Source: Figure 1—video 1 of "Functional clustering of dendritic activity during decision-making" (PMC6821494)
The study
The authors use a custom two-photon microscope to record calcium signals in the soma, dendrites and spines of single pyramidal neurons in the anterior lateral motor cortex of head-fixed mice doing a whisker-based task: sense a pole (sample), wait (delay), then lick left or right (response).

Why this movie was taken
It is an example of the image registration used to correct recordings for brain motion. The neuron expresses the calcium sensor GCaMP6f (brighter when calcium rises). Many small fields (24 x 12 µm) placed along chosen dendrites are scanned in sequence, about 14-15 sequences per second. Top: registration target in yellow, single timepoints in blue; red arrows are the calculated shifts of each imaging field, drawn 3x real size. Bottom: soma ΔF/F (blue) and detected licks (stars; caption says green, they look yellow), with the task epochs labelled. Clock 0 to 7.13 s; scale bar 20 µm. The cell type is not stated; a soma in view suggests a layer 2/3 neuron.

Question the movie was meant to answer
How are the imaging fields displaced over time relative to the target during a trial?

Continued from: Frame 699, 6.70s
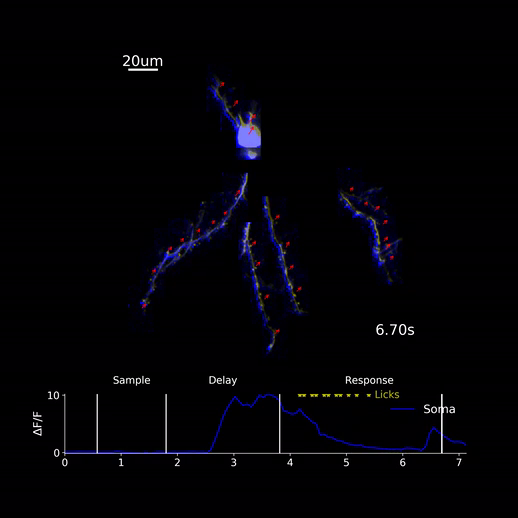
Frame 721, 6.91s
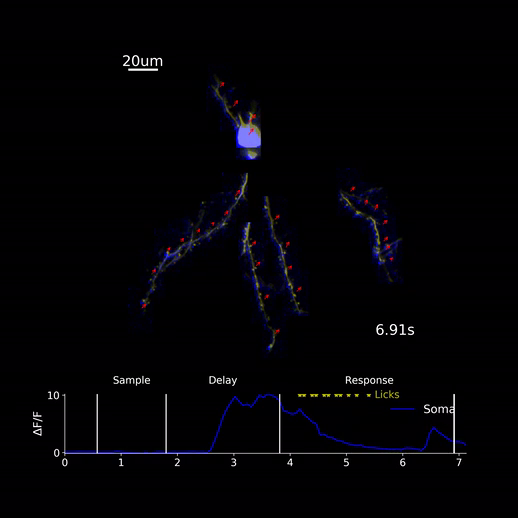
The neuron is silent again after its brief second burst, and only its soma still holds much calcium. The dendritic trunks fall from about a quarter of the delay peak to rest by 6.84–6.91 s, so spikes have all but stopped. Somatic ΔF/F falls from about 3.3 to 2 by 6.91 s without a rebound, halving in roughly 0.3 s. That is faster than the average fall during licking, probably because this burst loaded the soma with less calcium.

The long branch, its thin side processes and the central and lateral dendrites dim together, as expected once spikes no longer invade them, while the piece below the soma dims more slowly, like the soma. The spine at the bend of the distal long branch stays bright after its shaft has dimmed. It was also bright before the burst, so continuing local input is likely, though slow clearance from the spine could add to it. The neighbouring processes remain faint.

The soma's offset eases to about 1.6 µm and most dendritic offsets barely change, so lateral motion is an unlikely cause of the fading.

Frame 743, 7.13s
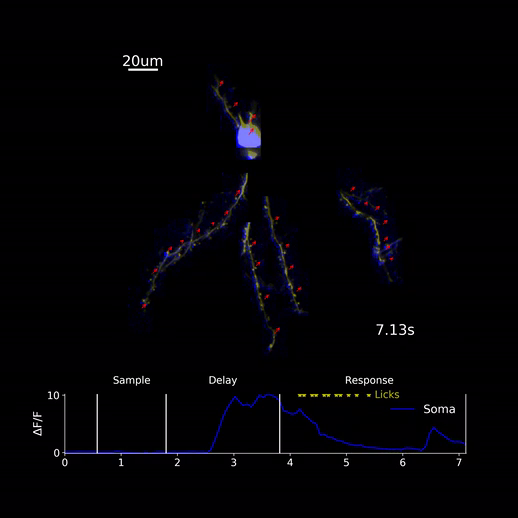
The neuron's somatic calcium is still draining after the second burst, but more slowly. Somatic ΔF/F holds near 2 until about 7.0 s and slips to about 1.6 by 7.13 s. The dendritic trunks are already at rest, so slow clearance from the soma explains this tail better than further spikes; no rebound points to a new burst. The recording ends with the soma above its pre-burst level of about 0.6, so full recovery is not seen. The spine at the bend of the distal long branch remains bright beside its resting shaft, and the neighbouring processes stay faint.

The soma's offset ends near 1.6 µm, while most dendritic offsets stay around 1 µm in a shared direction. Across the trial, fields strayed up to about 2.7 µm, wider than a spine, and often differed between soma and branches. One shift for the whole cell would therefore leave some spines misaligned, so each field needs its own correction; movement in depth is not shown by these arrows.

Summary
A layer 2/3 pyramidal neuron (another movie of the same fields is labelled so) integrates synaptic input in its spiny dendrites and fires when its soma is depolarised enough. Back-propagating spikes then open calcium channels, so GCaMP6f brightens throughout the cell. This neuron did not fire detectably through sampling (about 0.58–1.8 s) and early delay, although single spines brightened. From about 2.59 s calcium rose in the soma and all recorded dendrites, best explained by a burst of spikes. The dendrites, which clear calcium faster than the soma, then show two bouts: a peak at 2.88–2.95 s, a fall to about 40% by 3.31 s, and a rebound to about 75% at 3.46–3.60 s. Somatic ΔF/F smoothed this into a dip from near 10 to about 8 and back. Dendritic calcium fell again from about 3.67 s, before the response period began (about 3.81 s), and reached rest by about 4.1–4.2 s, as the first lick was detected (about 4.18 s). The soma drained slowly to about 0.7 by 5.83 s without following licks; its small rise at 4.18 s had no dendritic counterpart and may be motion. This timing suits planning rather than pacing licks, although one trial cannot establish that. A smaller burst peaked above 4 near 6.55 s, about a second after licking ended; the dendrites cleared by about 6.9 s but the soma had not by 7.13 s.

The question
The movie answers this partly. Fields stayed within roughly 2.7 µm of target, averaging about 1 µm before sampling and 1.4 µm in the delay, mostly displaced in a shared direction from the start. They fluctuated between scans rather than drifting steadily. Displacement also differed across the cell: at 3.60 s the soma was about 2.4 µm off while the long branch's tip was about 1 µm off. The largest jumps, over 1 µm between scans with directions scattering, came in mid-sampling (1.15–1.44 s) and around the first licks (4.18–4.39 s), but most fields realigned by 4.54 s during continued licking. Sequential scanning, tissue deformation and registration error could all contribute to the differences. Depth motion is not shown, sizes are estimated from arrows, and one trial cannot link motion to behaviour.

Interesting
1. A spine on the distal long branch brightened alone from about 1.1 s until the burst, and again from 5.69 s, while its parent shaft was at rest. Local synaptic input is likely (fairly confident): in another trial of this neuron the example spine marked at this site also rose during sampling and response without its dendrite. Blocking NMDA receptors locally, and labelling nearby axons, would test this.

2. Processes beside the lateral dendrite brightened around 1.08–1.30 s and in two waves at 4.61 and 4.90–4.97 s, while this cell was silent. They probably belong to another neuron (fairly confident); in the other trial they were also bright before sampling, so they need not be tied to one epoch. Tracing them in a volume stack and correlating them with their own soma over many trials would test this.

3. A cell-wide burst began near 6.4 s without detected licks, and in the other trial bursts also came about 3 s after the response began. They could reflect outcome, which neurons in this area can signal (PMC9534763), undetected movement or spontaneous activity; the cause is unknown. Aligning many trials to reward, face and body video, and varying reward timing, could separate these.

4. The same branches brightened first at 2.59 and 6.41 s. They also lead by about 20 ms when calcium falls during the delay, so scan order is a likelier cause than a true dendritic lead. Reordering the scan, with somatic voltage recording, would settle it.

